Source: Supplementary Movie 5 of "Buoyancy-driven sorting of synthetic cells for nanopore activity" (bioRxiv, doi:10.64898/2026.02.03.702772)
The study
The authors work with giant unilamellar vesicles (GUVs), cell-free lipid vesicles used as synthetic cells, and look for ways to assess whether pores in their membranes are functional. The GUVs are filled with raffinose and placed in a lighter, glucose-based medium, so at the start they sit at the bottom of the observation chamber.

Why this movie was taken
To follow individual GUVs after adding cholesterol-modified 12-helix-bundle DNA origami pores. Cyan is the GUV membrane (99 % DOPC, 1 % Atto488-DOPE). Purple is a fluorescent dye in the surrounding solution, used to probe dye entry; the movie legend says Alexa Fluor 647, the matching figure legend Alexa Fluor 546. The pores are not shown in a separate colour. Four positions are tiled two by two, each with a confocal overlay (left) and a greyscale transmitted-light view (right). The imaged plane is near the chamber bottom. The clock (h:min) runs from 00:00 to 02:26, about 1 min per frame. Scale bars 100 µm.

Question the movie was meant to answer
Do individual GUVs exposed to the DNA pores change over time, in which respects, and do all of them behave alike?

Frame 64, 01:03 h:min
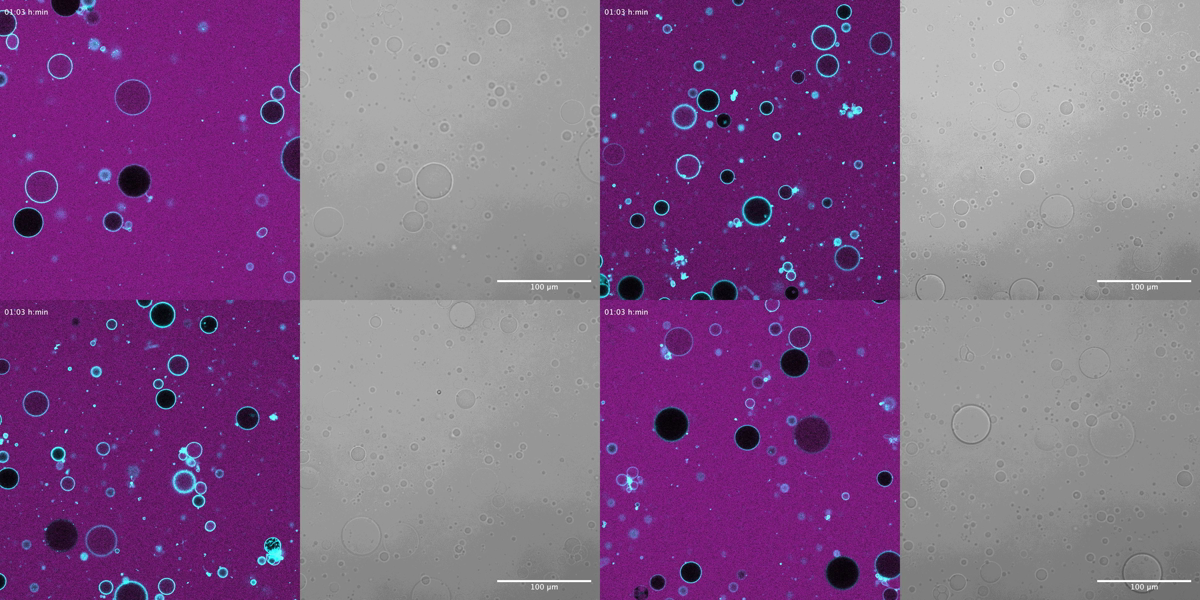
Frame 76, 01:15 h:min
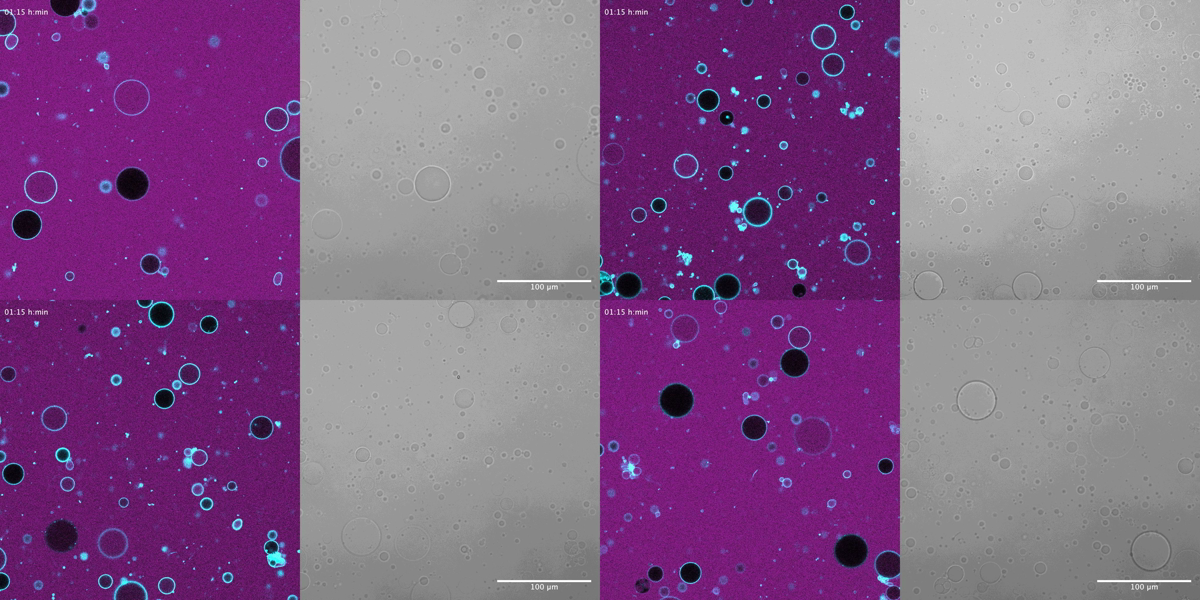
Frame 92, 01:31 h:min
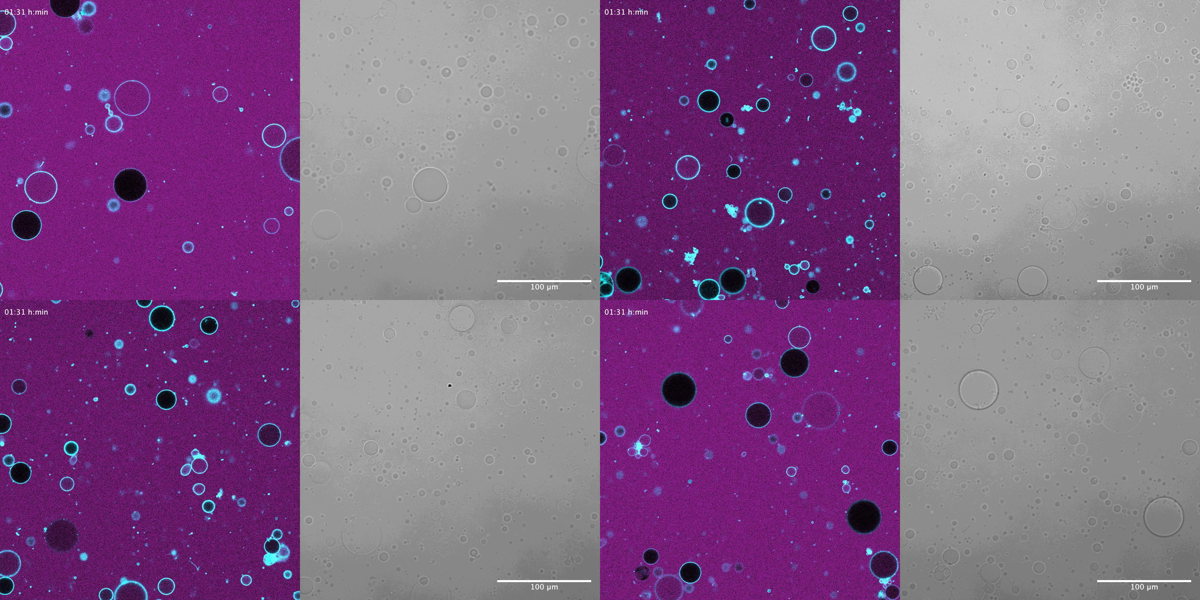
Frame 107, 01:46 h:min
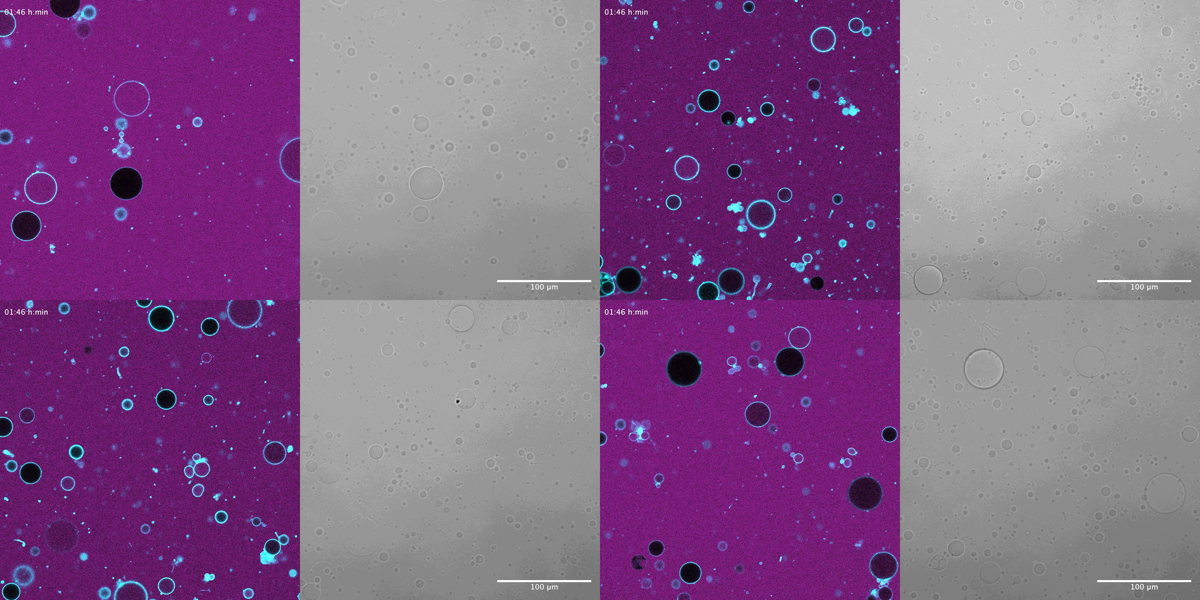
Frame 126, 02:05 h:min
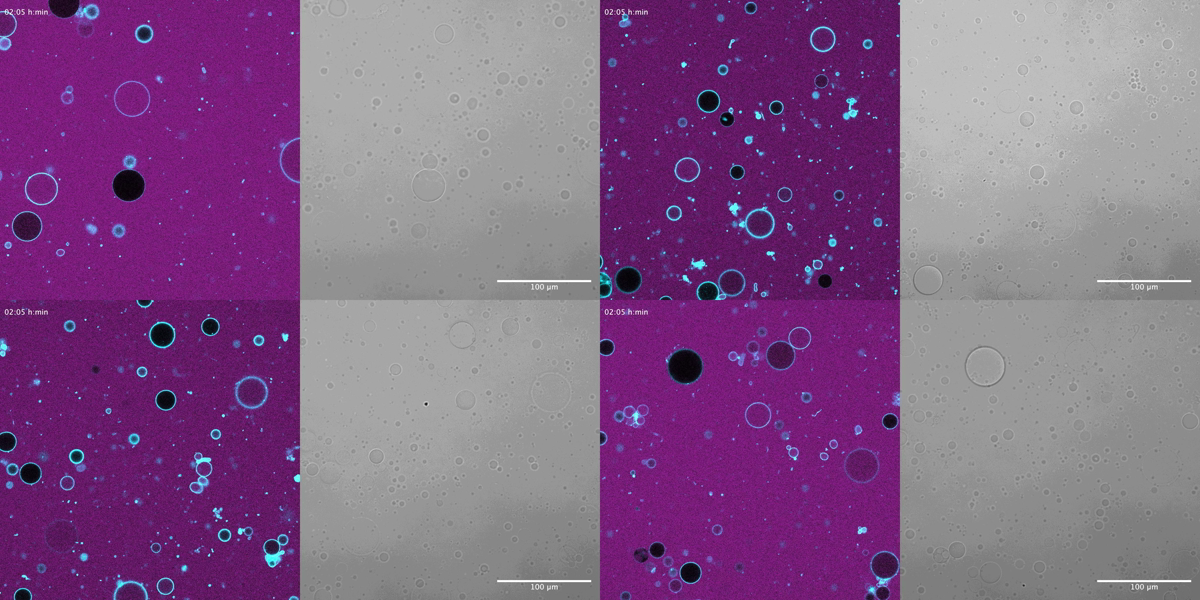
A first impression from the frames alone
Dye entry stops at about 30 % for some 25 minutes, then resumes and nearly completes. Seen: dye holds at about 30 % from about 01:17, then climbs past half by 01:46 and to nearly 90 % by about 01:49. A lower-left GUV in the touching pair independently pauses at about a third between 00:59 and 01:11, with its transmitted-light outline pausing too. Inference: conduction can be lost and regained on a scale of tens of minutes, by pore closure, blockage, detachment and reinsertion, or resealing defects. DNA bundles are usually treated as static channels, so long closed periods in single vesicles deserve attention.

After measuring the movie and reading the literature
Two leaky vesicles stalled, then leaked again
In 2 of about 58 vesicles that took up dye after DNA pores were added, dye entry nearly stopped for about 15 to 25 minutes at roughly a quarter full and then resumed, suddenly in one and gradually in the other; the cause was not tested.

What cannot be tested comes first. The movie has no labelled pores, no bleaching, no calibrated dye scale and no pore-free time-lapse, so it cannot say what opens and closes.

The stall itself is real, but rare: clear in 2 of about 58 vesicles that fill with dye, with one more weak case. The target stayed dark for an hour, filled to about 20 % between frames 60 and 77, and then almost stopped. Its filling rate fell from 0.008-0.017 to 0.0011 per minute for 16 minutes, then crept up. From frame 105 to 110 the dye rose from 26 to 85 %, about forty times faster than the first leak. The first reader's 30 % should be about 20 %. Ring size, ring brightness, lumen evenness and outside dye stayed steady, so defocus and overlap are unlikely.

The second vesicle, in another position, filled to 25 %, held for about 15 minutes and resumed. Its transmitted-light edge faded, paused and faded in step, independent evidence that sugar exchange stopped too. The same test on the target was too noisy to help.

That permeability of a whole vesicle can be lost and regained is therefore supported for these two. That DNA channels have long closed periods is not shown. With the paper's channel size and an assumed dye diffusion constant, the target's first leak equals roughly ten channels, its stall one, its burst hundreds. A few larger openings that reseal and reform fit this better than independent channels closing together, and another vesicle filled within a minute. Yet the second vesicle speaks the other way: it restarted gradually at nearly its old rate, as reopening of the same pathways would. An osmotic cycle is also not excluded, because the target's radius rose 0.3 % during the stall and fell 0.3 % at the burst, though this is at the limit of the method. Nor did the target float after filling, at least by the end of the movie.

The paper describes dye influx followed by floating. Its Fig. 4f includes a trace flat near 0.22 before a steep rise, but shows no earlier rise. The nearest paper opened reports a lag and usually exponential filling with DNA pores, and gating of first-generation pores in planar bilayers. What is left as new is the stall and resumption in single vesicles, in 2 of about 58. It matters mainly to those who read a dye plateau as a low number of pores.

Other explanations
(a) The same origami channels close or clog and reopen: 25 %. For: the second vesicle regains its old rate; spontaneous closure of first-generation DNA channels in planar bilayers is on record. Against: many must close together; the target restarts about 40 times faster than its first leak. 
(b) Pores detach and others insert later: 12 %. For: floating fractions keep rising for hours in the paper. Against: near-synchronous loss, many anchors. 
(c) Osmotic swell-burst: 10 %. For: the target's radius goes 12.413 (early stall), 12.448 (late stall), 12.411 (after the burst), a 0.3 % rise and fall in the expected direction; intact vesicles gain about 2-4 % over the movie, by swelling or focus. Against: the change is at the systematic limit; the larger shrinkage first measured was bias from the dye step; no dip at the start of the first leak. Not measured reliably in the second vesicle, whose membrane is faint. 
(d) Optical, drift or display artefact: 3 %. Against: stable ring, flat profile, steady outside dye, and a matching transmitted-light pause in the second vesicle.

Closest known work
Nearest opened: PMC5036142 (passages read), dye influx into single GUVs through large DNA pores, with a lag and then usually exponential filling, attributed to simultaneous insertion of several channels; it also reports unstable conductance and gating of first-generation DNA pores in planar bilayers, and no spontaneous closure of its own pores in droplet bilayers. Same: DNA pores, single-GUV dye influx, known possibility of gating. Left as new: a near-stop and resumption of dye entry in single vesicles with DNA pores, seen in 2 of about 58. Its supplement was not read. Not opened, abstracts only: PMC12415194 and PMC9280716 (peptide leakage, transient or graded), PMC4197780 (swell-burst leakage). The literature search is limited to open PubMed Central titles and abstracts.

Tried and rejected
Swell-burst signature: a clear shrinkage with a ring centroid mostly vanished when the dye step was modelled; a 0.3 % rise and fall remains. Automatic tracking of the faint lower-left vesicle jumped to neighbours and was replaced by a dark-disc measure. Sudden jumps in several tracks (lower-left 13, 23, 25; upper-left 18; lower-right 17, 18) coincide with the fitted circle shrinking or moving and were set aside as linking errors. The transmitted-light test failed for the target for lack of contrast. Flotation gave no support: the target stays in the imaged plane to the end although about 95 % full, against the paper's general description of influx followed by floating.

